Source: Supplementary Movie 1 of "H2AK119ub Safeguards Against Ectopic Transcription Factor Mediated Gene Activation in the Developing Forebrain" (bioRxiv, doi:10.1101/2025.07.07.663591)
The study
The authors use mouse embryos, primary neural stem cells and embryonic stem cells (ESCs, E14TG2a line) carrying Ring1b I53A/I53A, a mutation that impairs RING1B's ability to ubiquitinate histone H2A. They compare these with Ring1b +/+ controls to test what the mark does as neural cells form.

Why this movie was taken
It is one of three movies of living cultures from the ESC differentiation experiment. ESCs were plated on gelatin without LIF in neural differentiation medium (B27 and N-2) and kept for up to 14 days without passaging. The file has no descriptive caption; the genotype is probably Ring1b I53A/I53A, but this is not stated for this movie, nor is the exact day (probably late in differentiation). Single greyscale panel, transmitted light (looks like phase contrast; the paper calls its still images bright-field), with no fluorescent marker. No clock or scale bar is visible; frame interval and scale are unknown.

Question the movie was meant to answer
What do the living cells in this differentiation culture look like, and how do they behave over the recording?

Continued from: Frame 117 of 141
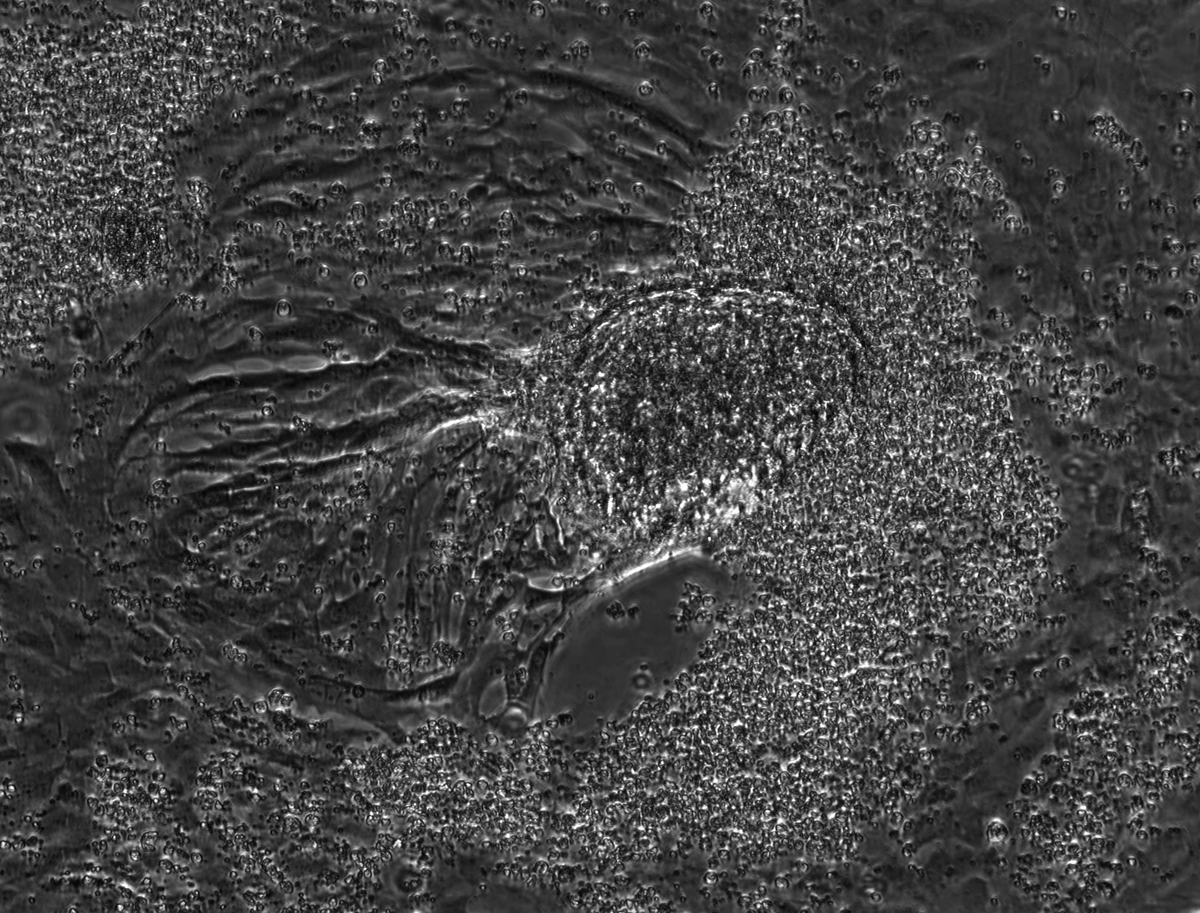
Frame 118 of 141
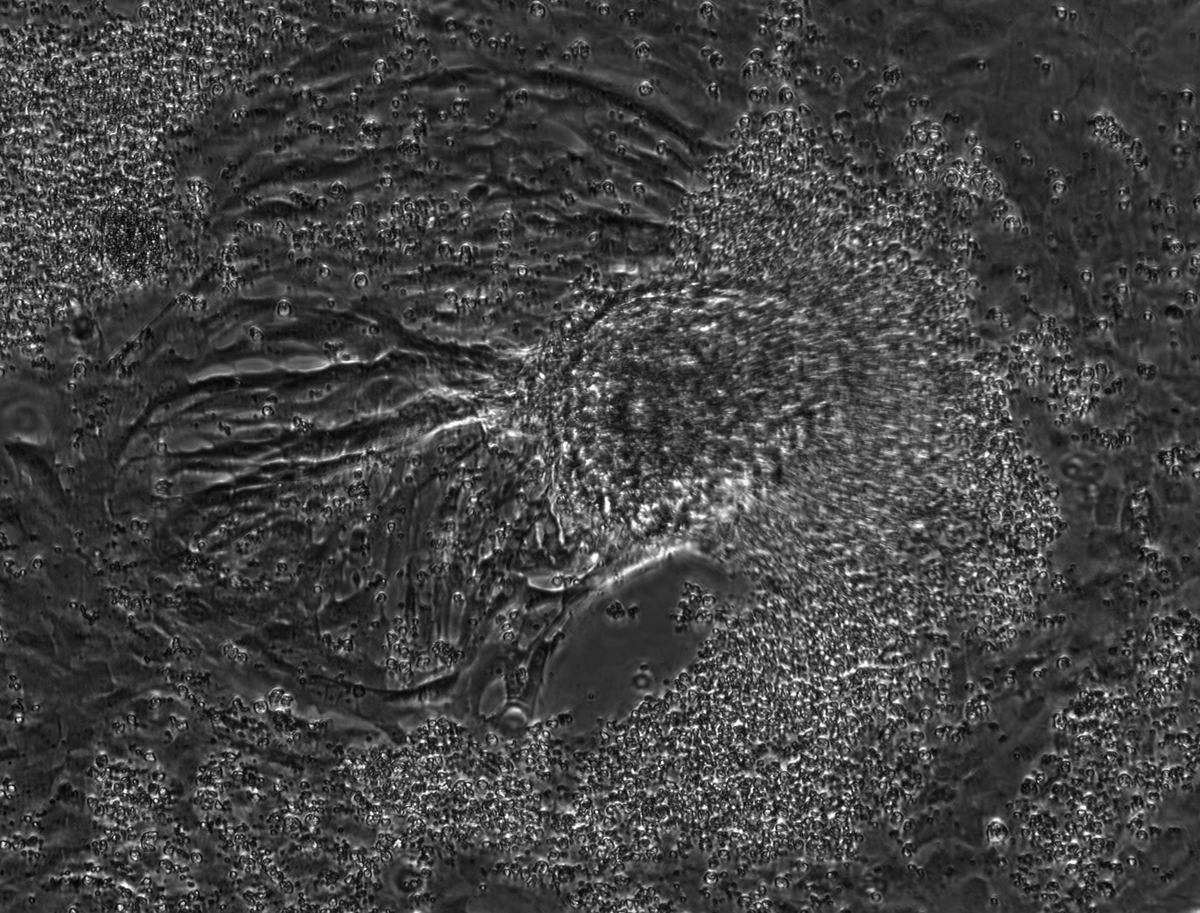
The contractile cells have fired a third time, on schedule. In one frame the mound's far rim is drawn toward the converging bundles and the margin's tip follows, while the carpet beyond smears into streaks fanning out from the mound and the elongated cells beside it move a little way toward it. Allowing for how far each movement had progressed, the two intervals agree to within about half a frame, at 44 to 45 frames each. Three evenly spaced onsets strongly favour a slow, self-timed pacemaker over sporadic twitching, probably through spontaneous membrane depolarisation or calcium release spreading between coupled cells.

The mound near the bundles stays fairly sharp and has already made most of its movement, while its far part and the carpet blur and are little more than halfway. That is expected if motion starts at the junction and passes outward. Bodies in the gap barely move, so the medium was not jolted. Regular beating fits cardiac-like cells, but other muscle can also be rhythmic, and the link to reduced H2AK119ub remains untested here.

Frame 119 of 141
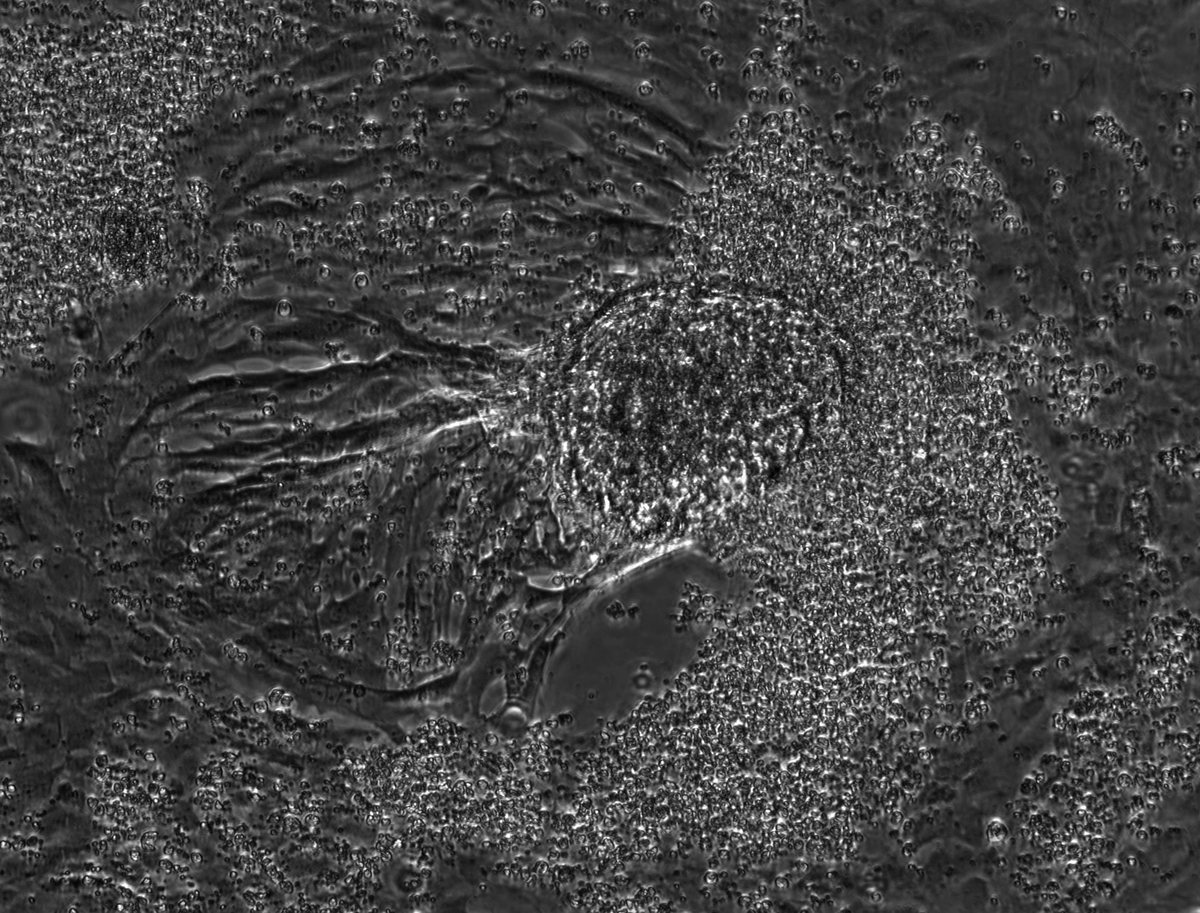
The third contraction has reached full shortening: the mound is compact, and its far rim is sharply resolved, drawn toward the converging bundles. The streaks in the carpet have vanished within one frame, so the dragged tissue has slowed or stopped too. The far rim and carpet made over a third of their travel during this step, whereas the part of the mound nearest the bundles had only about a fifth left to go. The margin's tip also moved a little farther. The near part therefore led while the far tissue caught up, which favours motion dying away outward from the junction, through either compliant tissue or a spreading activation wave. The elongated cells beside the mound reach their own smaller displacement toward it, so the tissue is closing in from both sides.

Myosin is probably at or near its greatest force now, while calcium is still high. The strongest streaks lasted one frame in the first and third contractions and more than one in the second, which may only reflect when each exposure fell. The same compact endpoint supports a stereotyped, muscle-like cycle; relaxation should follow promptly.

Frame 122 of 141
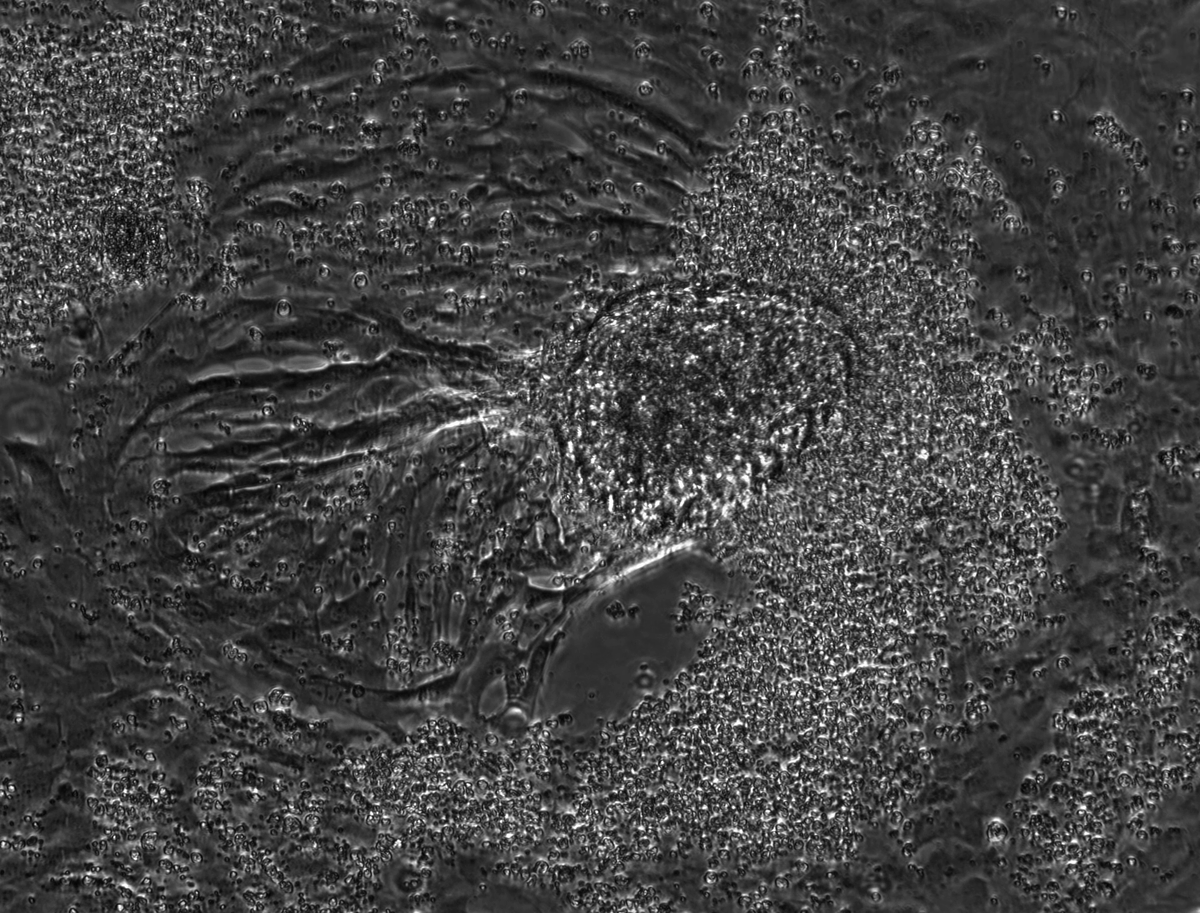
The tissue is relaxing from its third contraction after only a brief peak. The far rim barely moves in the first frame, then travels outward with growing speed and has recovered about a third of its displacement by frame 122; the carpet blurs faintly as it is carried back. The tip of the concave margin recovers to a similar extent, and the elongated cells beside the mound slide back about halfway from their smaller displacement. Force is therefore probably falling as calcium is cleared and cross-bridges detach, letting stretched matrix and neighbouring cells draw the tissue back.

The mound's bundle-facing edge has meanwhile returned all the way to about its resting place, well ahead of the rim. The junction has let go while the mound's body is still shortened, for the third time in the same order. This keeps contractile cells within the mound likely, activated or released later than those at its edge.

The timing closely matches both earlier cycles. Fast shortening and a somewhat slower return are now stereotyped, which supports muscle-like cells but still not a particular muscle type.

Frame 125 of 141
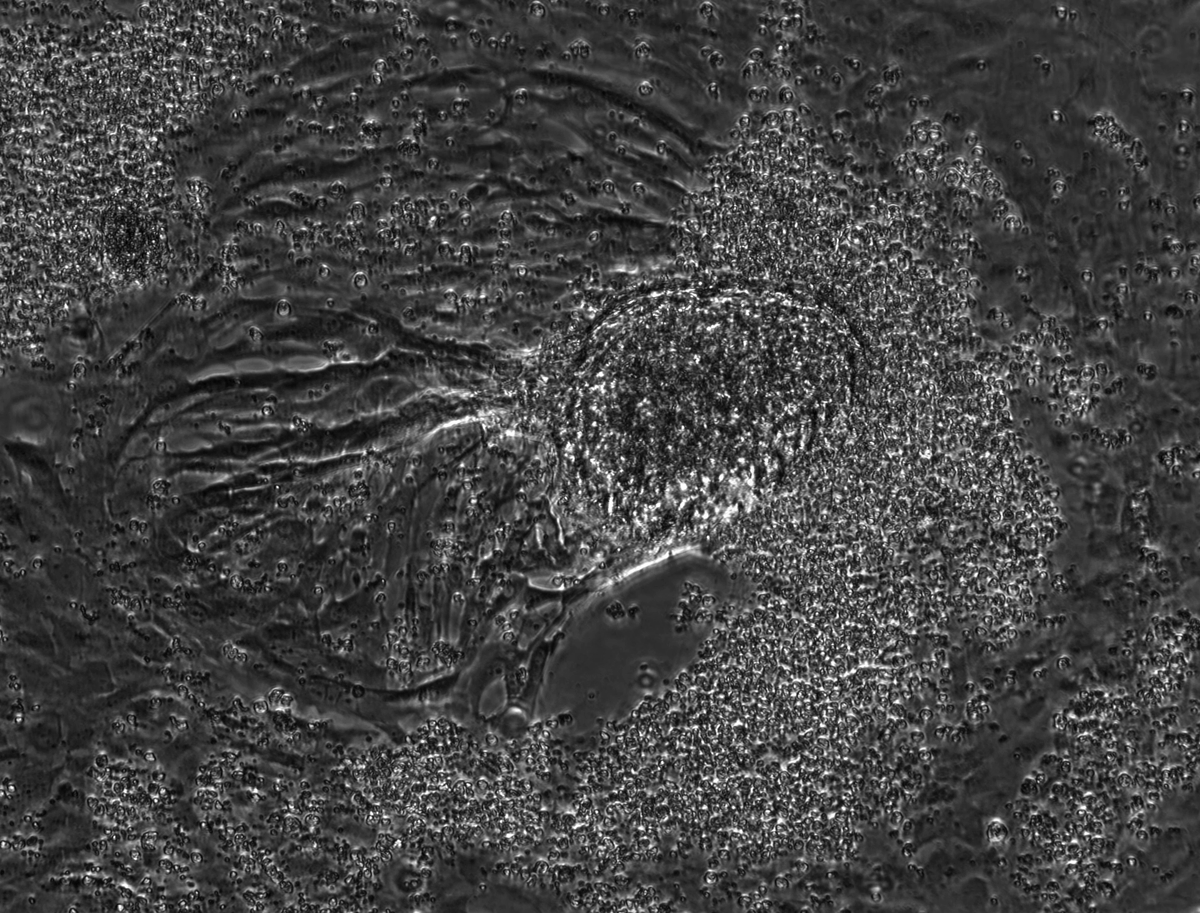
The mound completes most of its third relaxation, going from about a third to nearly nine-tenths recovered in three frames. Its far rim moves outward quickly at first and then slows, and the tip of the concave margin keeps pace with it. The elongated cells beside the mound settle back to within a small distance of rest. Contractile force is therefore probably falling fast as calcium is cleared and cross-bridges detach, while stretched matrix and neighbouring cells supply the pull. Because rim, margin and nearby carpet recover together, they behave as one connected tissue on this side of the mound; only the bundle-facing edge runs ahead.

The mound's upper edge changes from a dark, broken border to fine, bright concentric lines, which is the look it has whenever it is at rest. The border darkened in the earlier contractions too, so it is tied to the shortened state. Probably the mound thickens or tilts as it contracts and flattens again as tension drops, since phase contrast responds to thickness; moving slightly through focus would look similar.

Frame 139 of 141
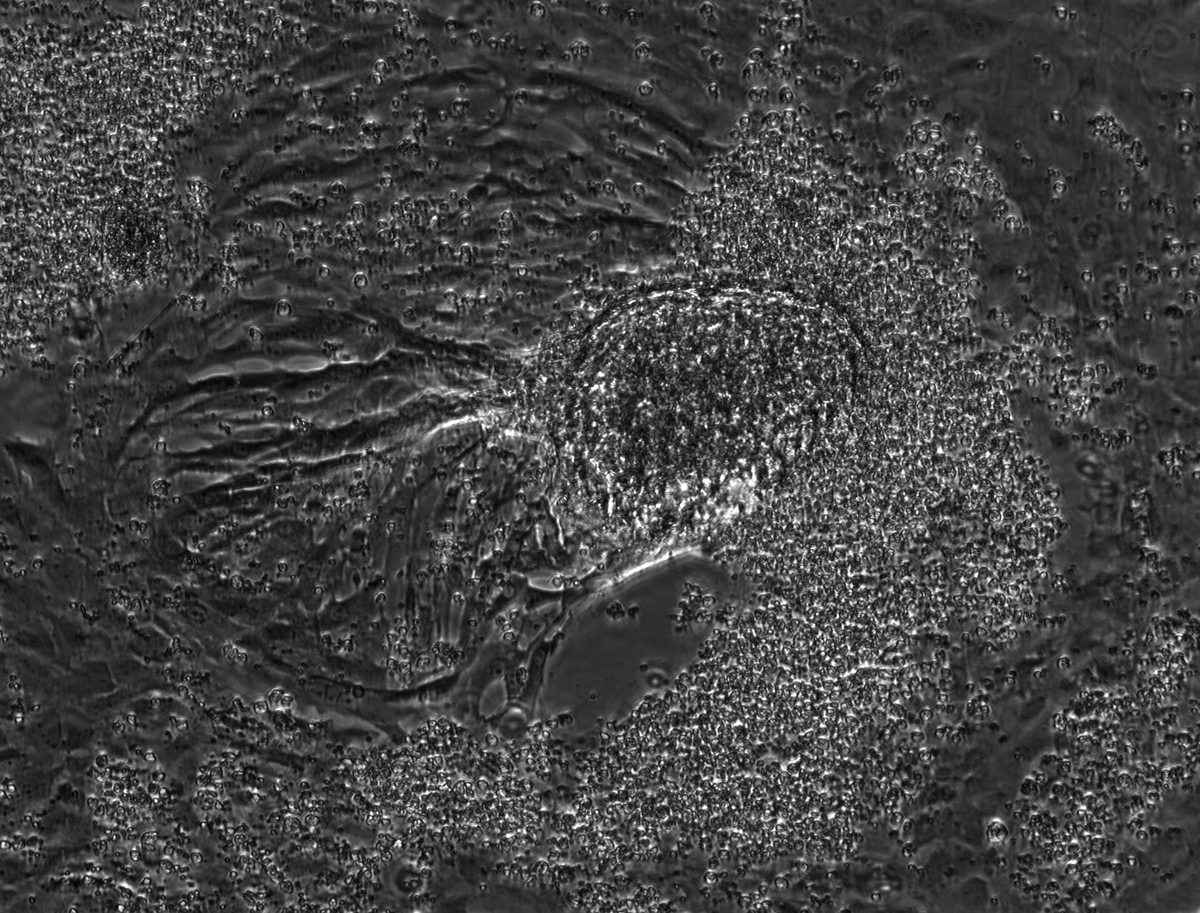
The mound has returned to rest after its third contraction. Its far rim and gap-facing refractile cells finish the last small part of their outward movement early on, then hold within the flicker, while the converging bundles and concave margin settle with them. Most active force has therefore probably decayed by 21 frames after onset, as in the second cycle, leaving elastic matrix and adhesions to balance resting tension. The tissue shows no tear or lasting distortion, so the cycle still looks largely reversible.

The fine, bright lines along the mound's upper edge persist, as they did at rest before each contraction, which fits a shape that changes only while the tissue is shortened.

A pacemaker firing every 44 to 45 frames would next fire near frame 162, beyond the end of this recording, so rhythm must rest on three onsets. That regularity favours cardiac-like or other spontaneously active muscle, but naming the cell type needs markers or calcium imaging.

The loose body in the gap keeps drifting, consistent with weak medium flow.

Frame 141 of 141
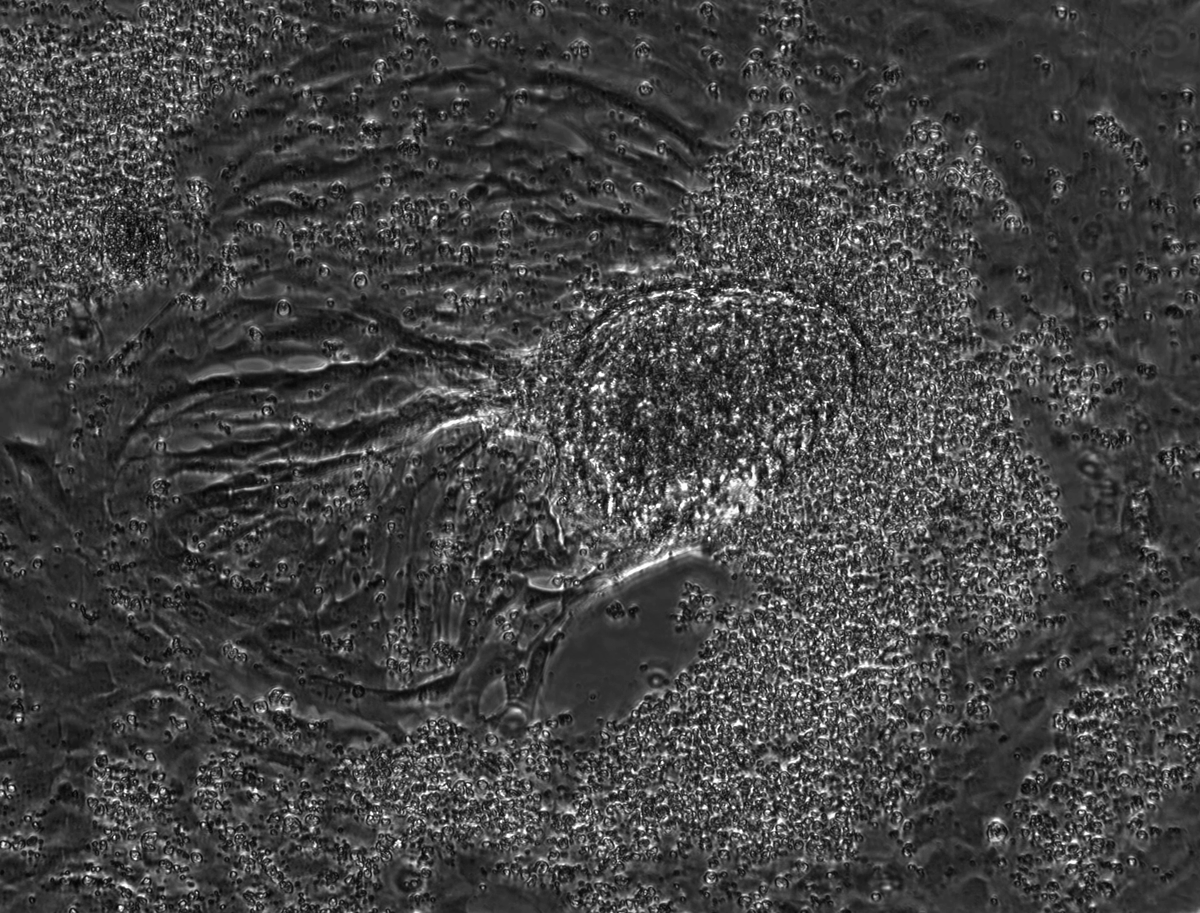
The mound ends the recording at rest, 23 frames after its third contraction began. Its far rim, gap-facing refractile cells, the bundles and the concave margin do not move beyond the flicker, so resting tension and elastic pull probably remain balanced. This quiet is expected in a cycle of 44 to 45 frames and adds no new test of rhythm.

Over the whole movie, a connected group of cells shortened suddenly three times, at even intervals, and relaxed each time over several frames followed by a slow tail. Tissue closed in from both sides on the mound's bundle-facing edge, and a patch of elongated cells farther away moved in time with it. That is best explained by spontaneously active, coupled muscle-like cells at the junction, within the mound and probably among the bundles, driven by periodic calcium rises. Which muscle type they are remains unresolved. Contractile cells in a neural protocol would fit non-neural genes escaping silencing when H2AK119ub is reduced, but only a confirmed genotype, Ring1b +/+ cultures and lineage markers could establish that.

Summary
This ESC-derived culture contains a spontaneously contractile tissue: a multilayered mound joined to bundles of elongated cells, with refractile bodies carpeting its surroundings. It was quiet until a faint blur at frame 28, then shortened suddenly at frames 29, 73 and 118. Each time the mound was drawn toward the bundles by about 2 to 3% of its length, while the nearby bundles moved a smaller distance toward the mound. Shortening was greatest at the mound's bundle-facing edge, and the carpet beyond was dragged and stretched. The pull took one to two frames. Relaxation began about a frame after the peak, was half complete three to four frames after the peak and about nine-tenths complete after six, then tailed off over roughly 15 more frames, without visible tearing.

Probably a calcium rise triggers actomyosin in coupled muscle-like cells, and stretched matrix and adhesions restore the tissue as force decays. The two intervals, both 44 to 45 frames, agree to about half a frame and favour a slow pacemaker, but three onsets cannot establish lasting rhythm. The mound ended at rest at frame 141; the frame interval is unknown.

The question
The movie answers clearly what these cells look like and how this field behaves. Frames 1 and 141 show a mixed culture of mound, elongated cells and refractile carpet, with no clear neurite network and little lasting change. Frames 29–30, 73–75 and 118–119 show abrupt contraction; frames 31–40, 76–82 and 120–125 show relaxation. No cell visibly divided or migrated.

It answers only partly which cells these are. Repeated, regular shortening strongly favours muscle-like cells, but does not identify cardiac, skeletal or smooth muscle. The paper's other two movies also show repeated contraction: one at intervals of 42 to 43 frames, the other roughly every 6 to 9 frames and less evenly. Contractile tissue is therefore not peculiar to this field, but genotype is unstated here for all three movies and frame intervals may differ, so none serves as a confirmed control. Loss of the PRC1 subunit RYBP lowered H2AK119ub and derepressed muscle-related genes during ESC neural differentiation (PMC10630410), which makes a Polycomb explanation plausible. Neurally induced human pluripotent cells have also produced spontaneously contracting skeletal myotubes (PMC4672046), so contraction alone does not prove it.

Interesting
First, the contractions were evenly spaced (frames 29, 73, 118), which could mean intrinsic pacemaking, perhaps cardiac-like. I am confident of the regularity over three onsets and unsure of cell type. Longer timed recordings with calcium imaging, channel blockers and cardiac troponin T, MyoD/myogenin and smooth-muscle myosin staining would test this.

Second, tissue converged from both sides on the mound's bundle-facing edge, and in every cycle that edge moved and let go before the far rim (frames 30–34, 75–79, 119–123). It briefly swung past rest while the mound's body was still shortened. Contraction probably starts at the junction and spreads outward through the mound, though uneven stiffness, or a mound sliding over cells beneath it, could look similar. Confidence is moderate. Faster calcium imaging, then laser-cutting the junction, would locate the force.

Third, a patch of elongated cells about three-quarters of a mound length away shortened slightly in each event, with a nearly still belt between it and the mound. Some elongated cells are therefore probably contractile and electrically coupled to the mound, although force carried through overlying cells is possible. I am fairly confident of the movement and less so of its cause. Calcium imaging with gap-junction blockers and sarcomere staining would separate these. The carpet, by contrast, moved less with distance from the mound, as expected if it was mainly dragged passively.

